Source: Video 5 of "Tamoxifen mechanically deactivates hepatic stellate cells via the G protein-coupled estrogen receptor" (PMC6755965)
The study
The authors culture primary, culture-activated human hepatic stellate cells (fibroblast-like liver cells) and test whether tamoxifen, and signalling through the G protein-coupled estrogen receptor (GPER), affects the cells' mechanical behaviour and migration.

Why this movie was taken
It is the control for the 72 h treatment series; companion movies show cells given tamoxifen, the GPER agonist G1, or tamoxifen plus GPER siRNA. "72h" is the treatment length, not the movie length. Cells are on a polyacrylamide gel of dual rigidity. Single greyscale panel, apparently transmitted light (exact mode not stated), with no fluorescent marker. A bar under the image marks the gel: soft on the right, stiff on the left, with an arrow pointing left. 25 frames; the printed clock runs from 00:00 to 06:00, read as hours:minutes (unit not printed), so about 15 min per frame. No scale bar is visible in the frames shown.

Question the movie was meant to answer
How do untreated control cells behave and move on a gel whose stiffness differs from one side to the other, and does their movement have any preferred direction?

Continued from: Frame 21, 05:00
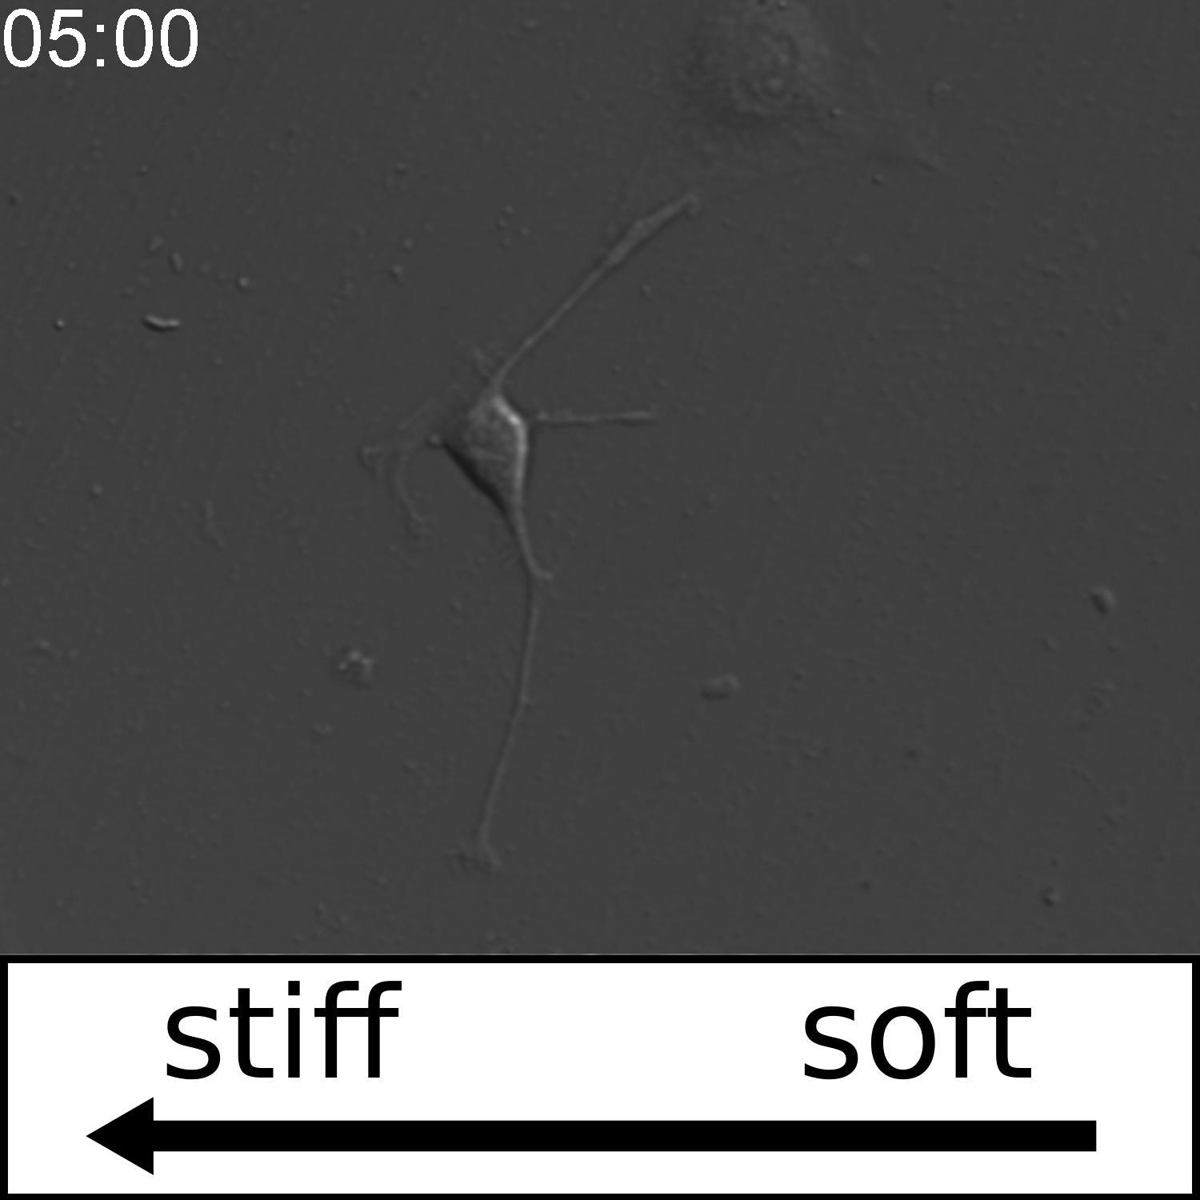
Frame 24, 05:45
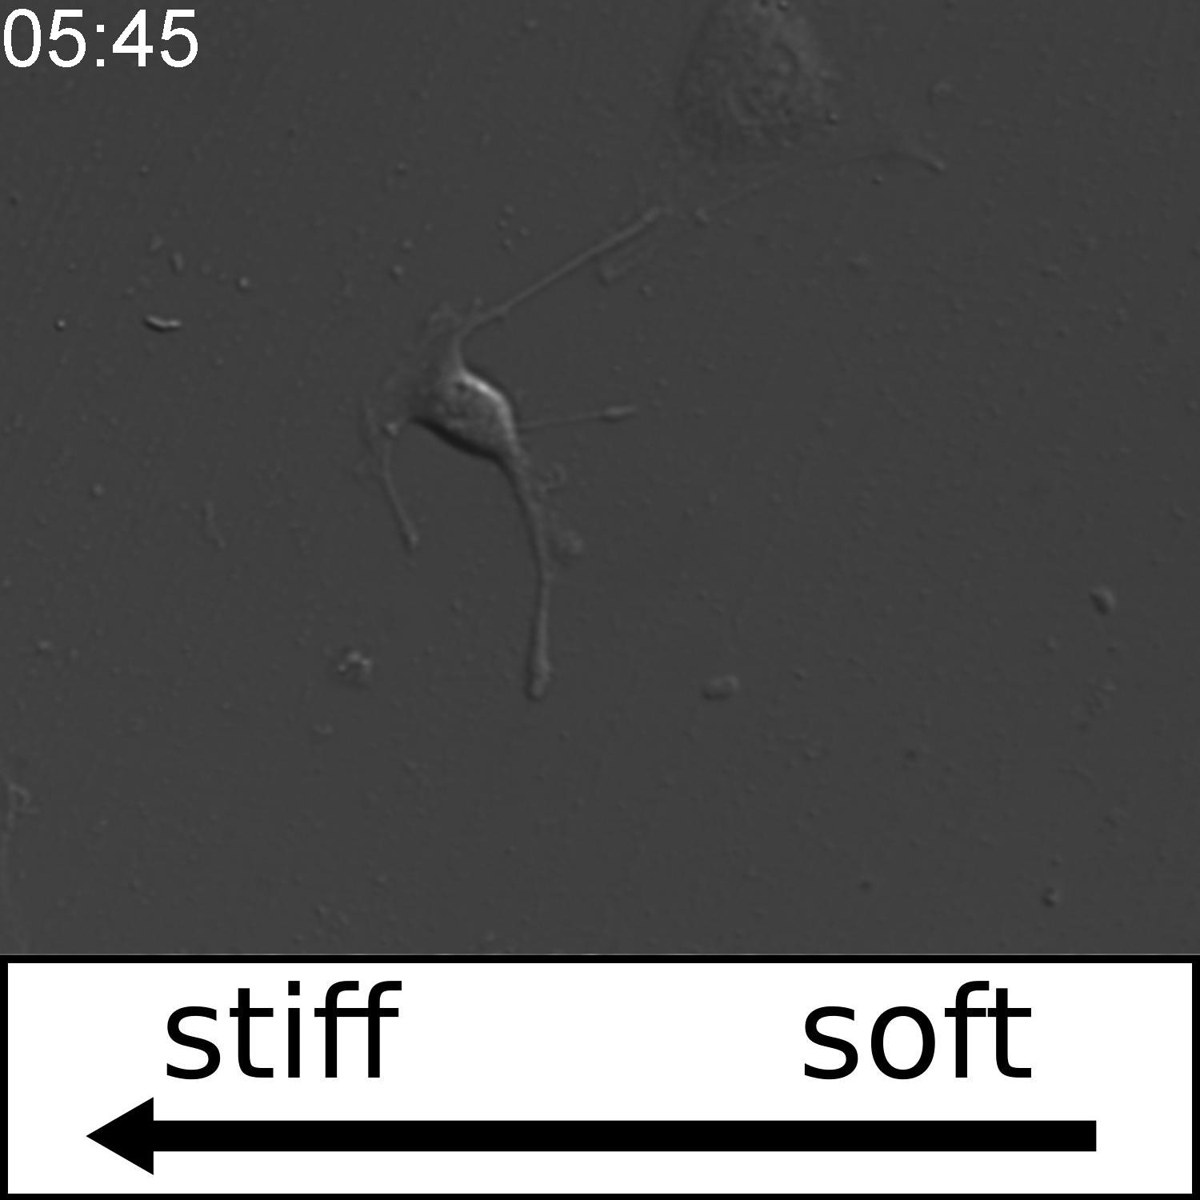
The stellate cell resolves its stalemate by letting go of the long process pointing away from the neighbour and rebuilding a broad front on its stiff-facing, neighbour-side shoulder. By 05:15 a ruffled sheet, probably branched actin, spreads there while the process's foot narrows. By 05:30 the process has sprung back by most of a body length, then shortens more slowly and ends in a blunt bulb by 05:45, as expected when actomyosin tension outlasts a failing adhesion.

The body shifts by a fraction of its length, first toward the neighbour, then stiffward. The 05:00 stop was therefore a pause, but the renewed movement is diagonal and supports durotaxis only weakly. The arm toward the neighbour thins, bends where it joins the new sheet and draws back slightly, leaving a faint strand toward the neighbour's margin. The soft-side strand slips only slightly, and small ruffles beside the shortened process show that protrusion is not confined to stiff-facing edges.

The neighbour is about as flat as it was at 04:00, so its spreading has levelled off, while its soft-side tip stays anchored.

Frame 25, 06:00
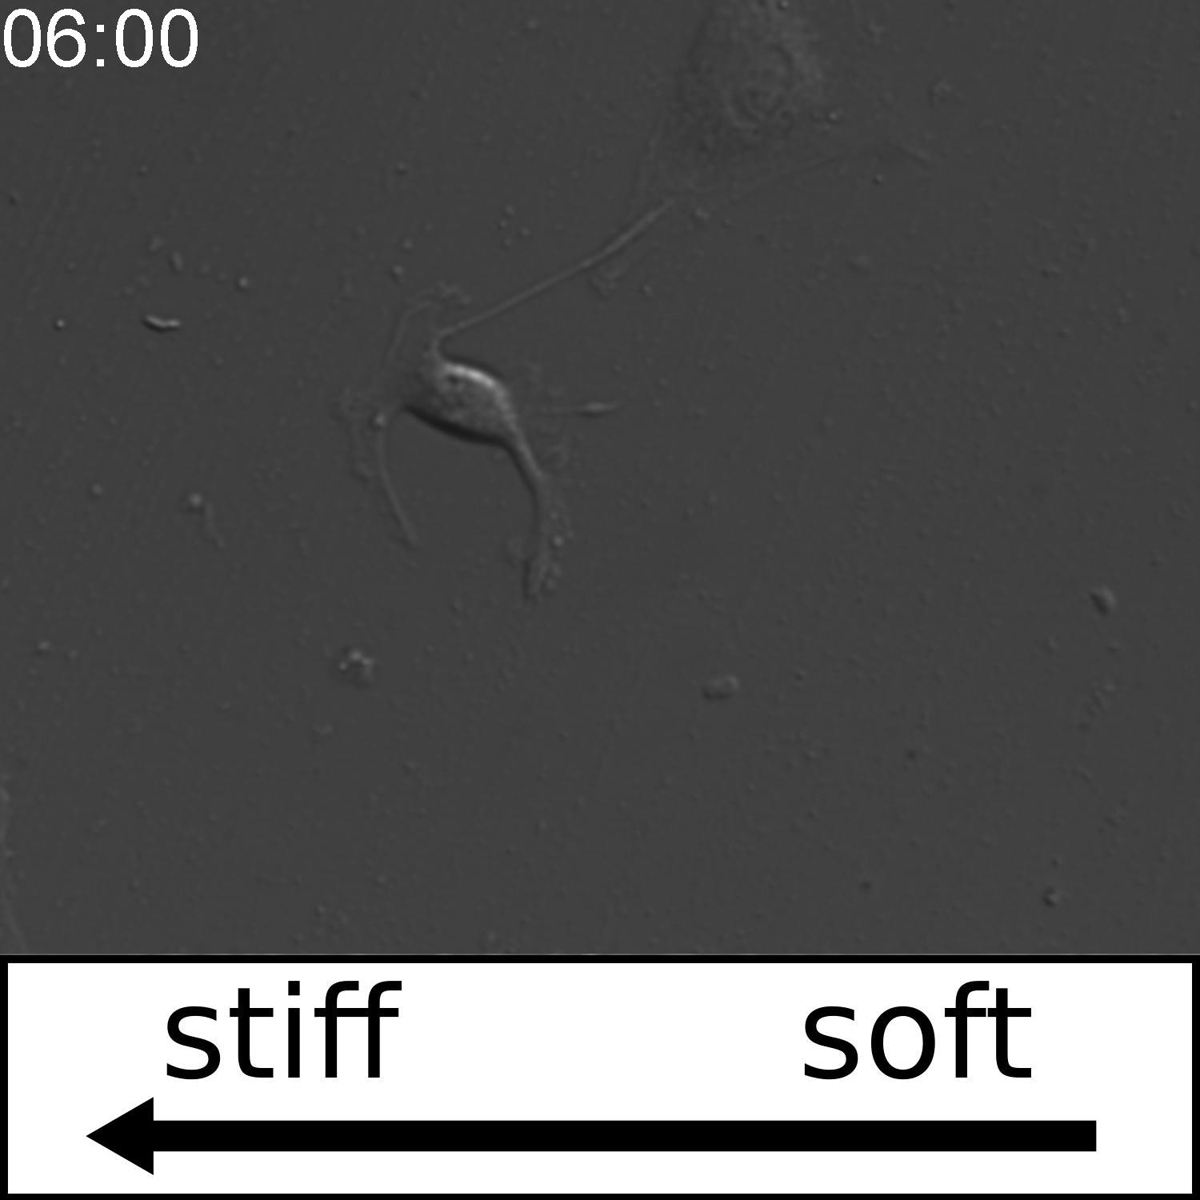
The stellate cell ends the movie rebuilding a stiff-facing front while still reeling in the process behind it. A thin lamella spreads between its neighbour-side shoulder and the stiff-side strand, with ruffles at its edge, probably from branched actin. The strand's tip holds, so the sheet seems to widen around an existing anchor. The opposite process recoils by nearly another body length, so the slowing seen at 05:45 was temporary. Its blunt bulb is now ragged, probably crumpled membrane or renewed ruffling as tension falls.

The arm toward the neighbour shifts its base stiffward and stays taut, its thicker outer part sliding toward the neighbour. The soft-side strand slips slightly, but the body mainly reorients and hardly advances. The cell nevertheless finishes well stiffward of its start. That net path fits durotaxis, but its pauses, cross-axis protrusions and neighbour contact leave persistent random migration or an influence of contact possible.

The neighbour is no flatter than before, and although its stiff-facing margin now looks straighter, it shows no clear stiffward shift. One travelling cell cannot establish a population bias.

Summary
An activated stellate cell moves by protruding thin, probably actin-driven sheets, anchoring them, and pulling against those anchors with contractile force, probably from actomyosin. It travels when one set of anchors fails before another. From 00:00 to 01:00 the tracked cell changed from a compact, nearly round body to a thin, branched shape with arms toward both stiff and soft gel. At 01:15 it was braced as a four-armed star. The foot pointing across the axis let go by 01:45, and the soft-side arm recoiled by 02:00 while the stiff-side lamella advanced. From 02:30 to 03:30 the body was hauled stiffward, trailing a tail. By 04:15 it had become a spindle across the stiffness axis, and its body stalled until about 05:00; its front corner was lost during that stall. From 05:15 it rebuilt a front and reeled in the process pointing away from the neighbour, but advanced little. The neighbour, rounded at first, spread into a thin, flat cell by about 04:00 and largely stayed put.

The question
The movie answers this partly. The control cells spread, polarise and remodel their protrusions, and one migrates. Its body ends roughly three starting diameters from its start, almost wholly stiffward in net terms. About three quarters of that occurs between 02:00 and 04:15; afterwards it reorients more than it advances. This fits durotaxis in untreated cells. In related pancreatic stellate cells on dual-rigidity polyacrylamide, cells at the boundary moved toward the stiff side, whereas cells on a single stiffness moved without direction, and the bias required focal adhesion kinase and myosin II (PMC5451433). Here the boundary is not marked within the field, the cell's largest protrusions often ran across the axis, and persistent random movement or neighbour contact could contribute. The neighbour's body shifts only slightly, within what spreading could produce. One travelling cell, with no measured stiffness profile, cannot establish a population preference.

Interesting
First, travel began slowly as the foot across the axis thinned and let go, then quickened when the soft-side arm recoiled (01:45–02:00). Selective adhesion failure on softer gel could steer the cell, but confidence is low because the cross-axis foot failed first, and a stiff-side corner later failed too (04:30–04:45). Paxillin imaging with traction force microscopy, compared with uniform gels, would test whether soft-side adhesions are shorter-lived.

Second, stiffward steps shrank from about a third of a body length per 15 minutes before 03:30 to almost none after 04:15. The cell's own process pointed at the neighbour by 03:30, but a gap stayed visible until 04:00 and closed by 04:15. Contact could tether the cell, yet the slowing began before visible contact, so fading stiffness difference or opposed cross-axis pulls are at least as plausible. Cutting the arm with a laser, tracking isolated cells and mapping stiffness by atomic force microscopy would separate these.

Third, after a thin, branched start the traveller became thick and narrow from about 02:00, while the neighbour became thin, broad and nearly stationary. This could reflect different contractility or activation, or local stiffness. The contrast is clear, but with two cells its meaning is speculative. Tracking many cells, then staining for phosphorylated myosin and α-smooth muscle actin, would test it.

